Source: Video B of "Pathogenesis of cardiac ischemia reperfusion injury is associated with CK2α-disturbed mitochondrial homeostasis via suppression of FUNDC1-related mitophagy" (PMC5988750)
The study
The authors use cardiac-specific knockout mice and primary mouse cardiomyocytes to test what CK2α and FUNDC1 do in ischemia reperfusion injury. In culture, the injury is mimicked by 45 min of hypoxia followed by 6 h of reoxygenation (HR). CK2α is silenced with siRNA; a control siRNA is used for comparison.

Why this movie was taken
It is one of four videos (A-D) of spontaneous contraction in primary cardiomyocytes isolated from wild-type mice, with or without CK2α siRNA, in the HR experiment. The caption says only "Video B", so which of the conditions (HR or not, CK2α siRNA or control) this file shows is unsure. It is a single panel of cultured cells in transmitted light, with no fluorescent marker described; the brownish colour is not described as a stain. Frame interval, playback speed and scale are not given. The file has 1789 frames, of which about 439 are distinct.

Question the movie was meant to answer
Do the cells contract spontaneously in this condition, and with what rhythm and amplitude?

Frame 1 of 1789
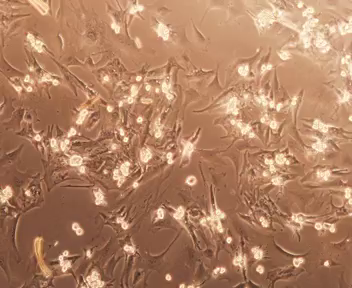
These are mouse cardiomyocytes in primary culture, muscle cells that can beat without a nerve or pacemaker. In such cultures, spontaneous membrane depolarization opens calcium channels, the sarcoplasmic reticulum releases more calcium, and sarcomeres shorten until calcium is pumped back; gap junctions let touching cells beat together. Mitochondria supply the ATP for both contraction and calcium removal, so hypoxia followed by reoxygenation threatens rhythm and force alike. In other work, CK2α phosphorylates FUNDC1 and restrains its removal of damaged mitochondria. Silencing CK2α therefore tests whether freeing that mitophagy preserves beating, although which condition this dish represents is not certain.

The myocytes have attached in irregular islands, where spindle-shaped and branched cells overlap and touch, offering possible routes for electrical coupling. Thin, flat cells at the edges may include fibroblasts, common in these preparations, but shape alone cannot identify them. Many rounded, phase-bright cells sit singly or in clumps on the islands; they are probably poorly attached, dying or dead, but isolation alone can leave such cells, so they are not proof of reoxygenation injury. Bare gaps separate some islands and could let them beat independently. A still frame cannot show whether any cell is contracting; that needs repeated shortening and relaxation in later frames.

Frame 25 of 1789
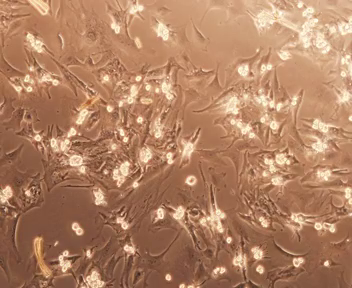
The myocytes are already beating, with different islands at different phases. In the islands across the gap from the crowded central one, the cells start the recording shortened and relax over the first dozen or so frames. Cells of the central island, including the star-shaped cell at its edge, shorten from about frame 10, and the star-shaped cell has begun to lengthen by the end. The picture is still sharpening during these opening frames, so the exact timing is only probable.

The movement is tiny, a fraction of the width of a rounded cell, as expected when sarcomeres of thin, well-spread cells shorten against their attachments and against passive neighbours. Shortening in one group while another relaxes suggests either that excitation reaches the central island late or that each group has its own pacemaker. One cycle cannot separate these, and it gives no rhythm. Nor does it reveal the HR or CK2α condition, but ATP supply and calcium handling are good enough here for contraction followed by relaxation.

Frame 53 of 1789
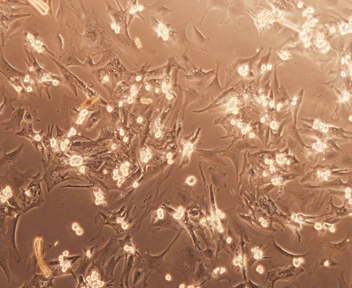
The myocytes of the central island relax over this interval. The star-shaped cell lengthens first and the crowded cells beside it follow, so the island is at rest by about frame 52. This is the phase when calcium is pumped back into the sarcoplasmic reticulum and the cross-bridges let go, an ATP-consuming step, and the spread cells regain their resting length without any lasting shortening.

On one small island across the gap, where a large clump of rounded cells sits beside a smaller one, the large clump is pulled away from its neighbour from about frame 28 and is drifting back by the end. The larger islands around it are at rest then, so a myocyte at this spot probably contracts on its own schedule and drags its passengers along. The isolated round cell in the gap does not share the pull, so the dish is not moving. In the farthest islands the next beat is just starting at the end, which shows that beating is repetitive but does not yet give its rhythm.

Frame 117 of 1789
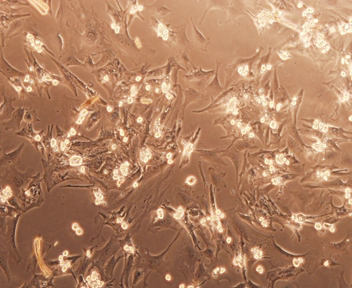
The myocytes beat twice across most of the dish in this interval, and the central island takes part in only the second beat. The islands across the gap shorten at about frame 58, and the intermediate island near the isolated round cell follows at about 73, yet the crowded central island stays relaxed. Then, at about frame 106, the central and intermediate islands shorten together, and the islands across the gap follow some nine frames later. The cells move by about a twentieth of a rounded cell's width, while the isolated round cell and the free rounded pair stay almost still.

The first beat probably failed to invade the central island, through weak coupling or because its cells were still refractory, although visible relaxation was over. The second began in or near the central island and probably travelled the other way. Alternatively, each island has its own pacemaker and these loosely entrain one another. Either way, excitation, calcium release and relaxation all work here; what looks fragile is coordination between groups. The condition remains unidentified.

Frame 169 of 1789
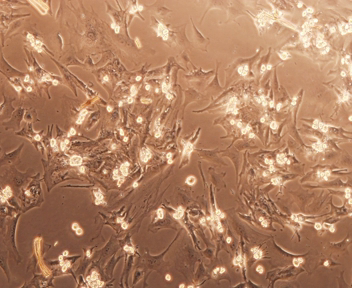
The myocytes relax from the last beat and then fall quiet, apart from one local pull. The islands across the gap and the central island lengthen back to rest by about frame 142. After that neither group starts a new beat before the interval ends, so this diastole is longer than the gap between the previous two beats.

During the pause, on the small island across the gap, the large clump of rounded cells moves away from the smaller clump at about frame 163. The shift is about half a picture element, under a tenth of a rounded cell's width, while the isolated round cell stays put. The same clump moved the same way earlier, again some 45 frames after the surrounding islands had begun to shorten. A myocyte beneath or beside it therefore probably contracts late, either triggered through a slow, weak connection or firing by itself. Its activity does not spread, which fits poor coupling. The pause itself probably reflects slow or irregular pacemaking, but movement alone cannot show whether cells depolarize without contracting.

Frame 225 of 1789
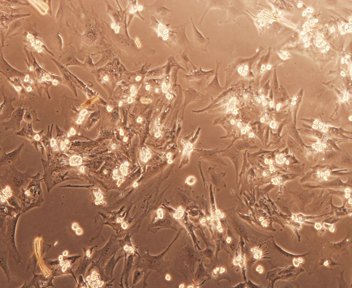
The myocytes end their long pause with a new beat. First, on the small island across the gap, the large clump that had been pulled aside returns to its resting place by about frame 181, so the late local contraction relaxed. The dish then stays quiet until about frame 217, when the islands across the gap shorten again, roughly 100 frames after their previous beat. As they do, the same clump is drawn the opposite way, toward its smaller neighbour, by the larger contraction around it. The two directions of pull therefore mark two different contractions.

A few cells near the central island also shorten at about this time, but the central island itself is only starting to move as the interval ends, and the star-shaped cell at its edge is still at rest. The beat probably begins across the gap and is spreading inward, although independent pacemakers remain possible. With intervals this uneven, rhythm is irregular so far; why, and in which condition, the movie cannot tell.

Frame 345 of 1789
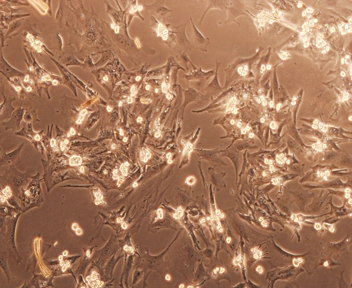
The myocytes complete two full beats, each starting in the islands across the gap and reaching the central island later. The second starts there at about frame 301, moves the intermediate island at about 313 and shortens the crowded central cells and the star-shaped cell at about 325. The earlier beat, already under way across the gap, reaches the central island at about 235. This order and a lag of roughly 20 frames recur, which favours slow spread of excitation between poorly joined islands over independent pacemakers, though entrainment of separate pacemakers is not excluded.

Each central contraction lasts about 20 frames or more and then lets go fully. Some 40 frames after each beat begins across the gap, the large clump on the small island is again tugged away from its neighbour, so a late local contraction accompanies both beats. At the end the central cells are part-way through relaxation and this clump is displaced. The picture darkens briefly at the end, which is not contraction.

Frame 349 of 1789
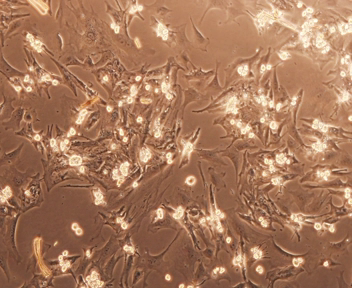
The myocytes cannot be seen to change here, because essentially one image is held on screen. It catches the central island about half-way through relaxation, with its cells still partly shortened, while the islands across the gap are at rest. On the small island across the gap the large clump of rounded cells is still held away from its neighbour.

The stillness therefore says nothing about excitation or force. What the single image does show is that the groups are out of step: the central cells are still lowering their calcium and releasing their cross-bridges when the cells across the gap have already finished, as expected if their beat came later.

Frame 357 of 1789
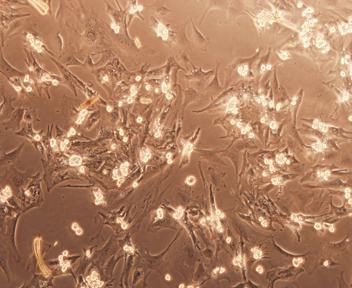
The myocytes of the central island continue to relax, and are nearly back to resting length by the end. The star-shaped cell at the edge, which relaxed earlier, has almost finished. On the small island across the gap, the large clump of rounded cells is also moving back toward its neighbour, so the late local contraction there is letting go too.

Both movements are slower than the shortening that preceded them, which is usual for cardiomyocytes: activator calcium is released quickly but must be pumped back at the cost of ATP. The islands across the gap stay at rest, so no new beat has started. Completing relaxation argues against a sustained contracture, but it does not reveal the condition of the dish.

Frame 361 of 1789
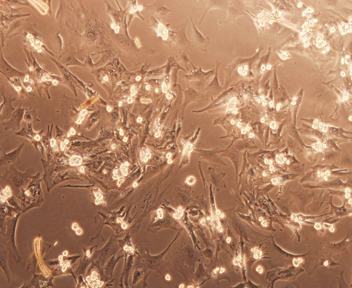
The myocytes of the central island complete their relaxation in this brief step. The crowded cells settle at resting length relative to the free rounded pair in the bare gap, which rests on no visible myocyte and serves as a fixed reference. The large clump on the small island across the gap has nearly regained its resting position as well.

The whole dish is now in diastole: the islands across the gap had already relaxed, and no cell group is starting a new contraction. The step contains one new image, so it says nothing about how long this rest will last. It does show that the preceding beat was a full cycle of shortening and relaxation, not a permanent slip of loosely attached cells.

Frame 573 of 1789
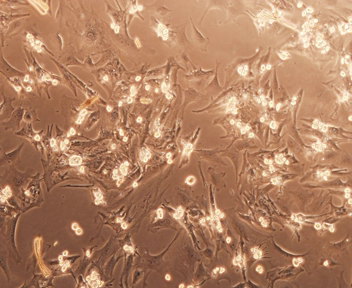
The myocytes keep beating, but one beat fails to reach the central island. The islands across the gap shorten at about frames 385, 451 and 553. The intermediate island follows each time, at about 391, 463 and 568. The central island follows the first at about 400 and the third at about 571, but stays relaxed after the second, leaving about 170 frames between its own beats. Cells in the central island move up to about a twentieth of a rounded cell's width, and the star-shaped cell somewhat more, while the isolated round cell in the gap stays nearly still.

A dropped beat fits conduction block between the intermediate and central islands, where thin bridges may carry too little current to excite the cells beyond. A separate pacemaker that skipped a cycle is the alternative. On the small island across the gap, the large clump is drawn toward its neighbour with each surrounding beat and pulled away some 35-50 frames after the first two beats begin, so a late local contraction persists. At the end the central cells have just shortened.

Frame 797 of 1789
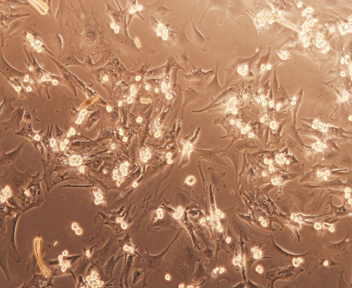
The myocytes beat on, then pause. The central island relaxes from the beat that opened the interval and shortens once more at about frame 658, some 30 frames after the islands across the gap, which beat at about 628. The islands across the gap beat again at about 700, but this time the intermediate island hardly moves and the central island stays at rest. The wave probably failed before or within the intermediate island, while a few cells nearby still shortened.

After that the dish is quiet for most of the remaining interval, except for a small, incomplete twitch in part of the islands across the gap near frame 781. This pause is longer than a usual cycle and probably reflects a missed pacemaker discharge, or one too weak to spread. The large clump on the small island is again pulled aside late after each beat, and rests in its intermediate position at the end. Attached cells regain full length after each contraction, so calcium removal and relaxation keep working.

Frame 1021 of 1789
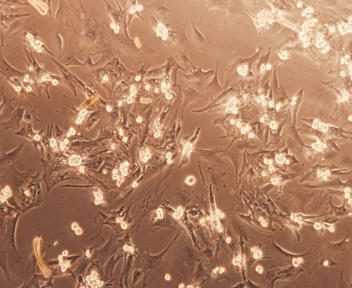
The myocytes beat three times, and all three beats appear in both the central island and the islands across the gap. The latter shorten first, at about frames 811, 883 and 961; the intermediate island follows some nine to fifteen frames later, and the central island at about 823, 910 and 988. The delay to the central island lengthens from about 12 to about 27 frames after the first beat, which came after a long rest. In other heart preparations, tissue that has rested longer recovers its excitability more fully and conducts faster, so slower conduction with shorter rest is a plausible cause.

The large clump at the central island's margin moves as part of the whole island's contraction, and is almost back at rest by the end as the last beat fades. On the small island across the gap, the other large clump is pulled away from its neighbour about 40-50 frames after each beat starts. Intervals of about 75-85 frames make this the steadiest run so far, with no sign of contracture.

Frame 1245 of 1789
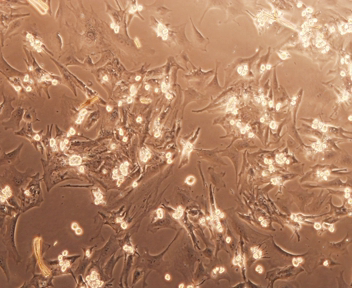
The myocytes give two more coordinated beats and then a pause. The islands across the gap shorten at about frames 1048 and 1132, and the central island follows each after about 15 to 18 frames, at 1063 and 1150. The intermediate island moves between the two, so the order again fits excitation passing from island to island. On the small island across the gap, the large clump is tugged aside at about 1090 and 1180, after each beat.

The central island then rests to the end of the interval. Small groups do not: a few cells beside the intermediate island twitch alone near frame 1120 and again near 1240, and at the end one of the islands across the gap is starting to shorten while its neighbours are still. These local twitches suggest that several sites can fire spontaneously and that many discharges fail to spread. The cells shorten and relax fully, so the weakness lies in timing and coordination as much as in force.

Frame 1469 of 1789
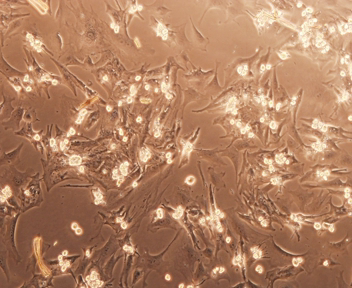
The myocytes beat irregularly, with one close-coupled pair of beats across the gap. A first wave passes in the usual order: islands across the gap at about frame 1255, intermediate island at 1261, central island at 1276. In the next, the islands across the gap shorten at about 1336 but the central island, including the star-shaped cell, only at about 1366, one of the longest delays seen so far. The intermediate island then shortens a second time at about 1372 and the islands across the gap at about 1378, only some 40 frames after their previous beat.

The late central contraction may have sent excitation back into cells that had already recovered, an echo beat, which slow conduction makes possible. An unrelated early discharge would look similar, because movement does not record voltage. A pause follows, broken only by local twitches, and part of the islands across the gap is beginning to contract at the end. Attached cells return to resting length each time, without visible contracture. Uneven coupling would explain this, but the condition remains unidentified.

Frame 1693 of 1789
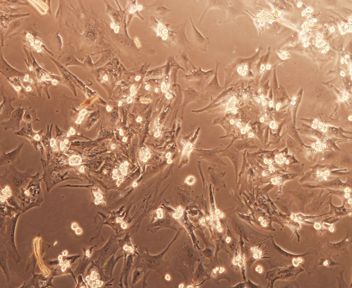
The myocytes complete two beats and are in a third at the end, each present in both the central island and the islands across the gap. Those across the gap shorten at about frames 1470-1480, 1570 and 1660, and the central island at about 1498, 1576 and 1675. The delay ranges from about 6 to about 20 frames, so the same two groups stay linked but the link is not constant. Pathways of differing length or strength, or a focus that moves between cells, could each cause that variation.

The rounded clumps of the central island shift together with the spread cells beneath them and come back after each beat, so they ride passively on contracting myocytes and stay tethered. The star-shaped cell at the edge is already lengthening at the end while the crowded cells beside it are still shortened. Amplitude shows no obvious decline across the beats. Repeated full relaxation speaks against progressive calcium overload here, though no calcium signal was recorded.

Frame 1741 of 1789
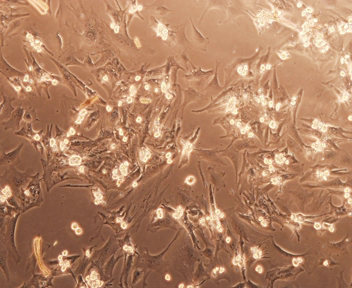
The myocytes finish one beat and start the next. The central island relaxes to rest by about frame 1705. Just then, on the small island across the gap, the large clump of rounded cells is pulled away from its neighbour, the late local contraction that has followed earlier beats, and it settles back by about 1730.

Near frame 1735 the farthest islands across the gap begin to shorten, and by 1738 most of that group is contracted, roughly 78 frames after its last beat. The central island and its star-shaped cell are still relaxed at the end, with the isolated round cell between the groups unmoved. The new beat therefore starts across the gap, in the usual order, and has not reached the central island. Whether it will do so depends on coupling between the islands, which the movie reports only through the timing of movement.

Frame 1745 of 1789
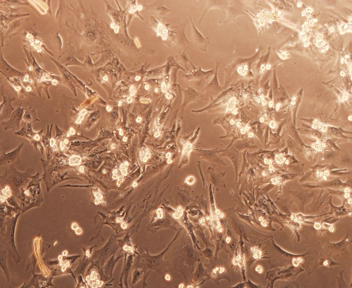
The myocytes are caught in mid-beat, with the islands across the gap shortened and the central island still relaxed. The star-shaped cell at the central island's edge keeps its resting length. At least three of these four frames repeat one image, so the lack of change is not a sign of quiescence.

This split state is informative: cells across the gap have released calcium and shortened while those of the central island remain in diastole. The islands therefore do not fire as one electrically continuous sheet, and any excitation passing between them arrives with a clear delay. The few refractile rods among the islands may be myocytes that kept an adult-like shape or dead remnants; their identity stays open.

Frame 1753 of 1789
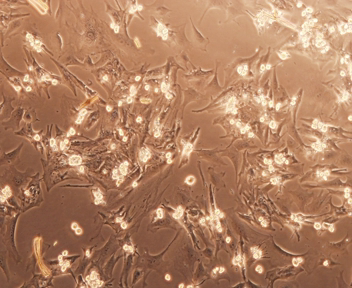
The myocytes of the central island now contract. Within this short step the intermediate island near the isolated round cell shortens first, and by the end the crowded central cells and the star-shaped cell have shortened too, about 15 frames after the islands across the gap began. The latter are already relaxing, so the beat moves through the dish as a sequence of islands.

Such an order is most simply read as excitation passing slowly through thin bridging cells or sparse gap junctions, with the intermediate island as a relay; a mechanical pull cannot easily explain it, because the islands shorten one after another while the isolated round cell between them hardly moves. Non-myocytes bridging the gaps could slow the spread, since in culture they can couple to myocytes and slow conduction (PMC7904933). Brightness dips slightly here, but the displacement of cells relative to the fixed round cell is independent of it.

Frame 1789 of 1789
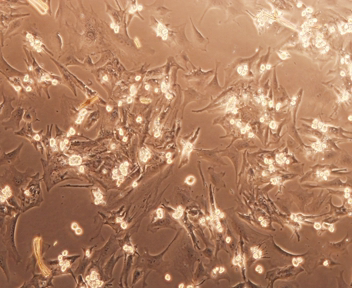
The myocytes end the recording by completing a full beat. The central island holds its shortening to about frame 1768; the star-shaped cell has let go by about 1774 and the crowded cells by about 1786. The islands across the gap had largely relaxed by about 1762. On the small island there, the large clump is first drawn toward its smaller neighbour and then, at the very end, pulled away from it, again some 45-50 frames after the beat began across the gap. This late local contraction is thus cut off before it relaxes.

The last beat repeats the usual order, with the islands across the gap first and the central island second. The cells still contract, recover their length and remain spread, so beating persists to the end with small amplitude and no contracture. Slow, uneven coupling between islands is the likeliest reason for the staggered timing, but separate pacemakers remain possible. The HR and CK2α condition cannot be read from this dish alone.

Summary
Primary cardiomyocytes can beat without a nerve: spontaneous depolarization admits calcium, the sarcoplasmic reticulum releases more, sarcomeres shorten, and ATP-driven pumping lets them relax. Gap junctions can spread excitation between touching cells, and mitochondria supply the ATP that hypoxia-reoxygenation threatens.

Here the islands beat throughout, from frame 1 to 1789, but with small movements. The islands across the gap start 21 beats and are already shortened in the opening frames; the crowded central island beats 18 times, the first at about frame 10. In nearly every beat the two share, the islands across the gap shorten first, an intermediate island follows, and the central island moves about 6-30 frames after the start. Near frame 106 the central island leads instead. It stays at rest during beats across the gap at about 58, 451 and 700. Near 1366 a late central beat is followed by an early second beat across the gap at 1378. On one small island a clump is pulled aside some 35-50 frames after most beats begin. Attached cells relax fully and stay spread, without contracture or detachment.

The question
The cells do contract spontaneously. The rhythm is slow in frames and irregular: beats are typically about 85-90 frames apart, ranging from 42 to 123 across the gap and from 75 to 171 in the central island after its opening beat. Each central contraction lasts about 20-30 frames. Amplitude is small: cells move about 0.4-0.6 picture elements, some 5-9% of a rounded cell's width, against about 0.05 for free round cells. No decline in amplitude is evident. Seconds and micrometres cannot be given, because real frame rate and scale are unknown. All four videos show repeated beats. If all have the same frame rate, Videos A and D beat more regularly, about every 72 and 81 frames, and Video C more slowly, about every 110. Without knowing which condition each file shows, this does not establish an effect of HR or CK2α.

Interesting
1. Beats usually cross the dish in the same order with variable delay, and some fail to enter the central island (58, 451, 700). This suggests weak, slow coupling with intermittent block; separate, loosely entrained pacemakers would also fit. Confidence is high for the timing, moderate for block. Optical mapping of voltage, local pacing and connexin 43 staining would test it.

2. A central beat delayed to 1366 is followed by an early beat across the gap at 1378, and the beat near 106 also runs outward from the central island. Excitation may travel both ways and sometimes return as an echo; a second focus could do the same. Confidence is low. Voltage mapping, or cutting the bridging processes, would separate these.

3. A clump on one small island is drawn toward its neighbour during the surrounding beat and away from it some 35-50 frames later (for example 169, 345, 601, 1789). A late local contraction is likely; a delayed, calcium-driven afterbeat is one guess and slow conduction another. Confidence is high for the two-way movement, low for cause. Calcium imaging at a high, known frame rate, and troponin staining of the cell involved, would distinguish them.

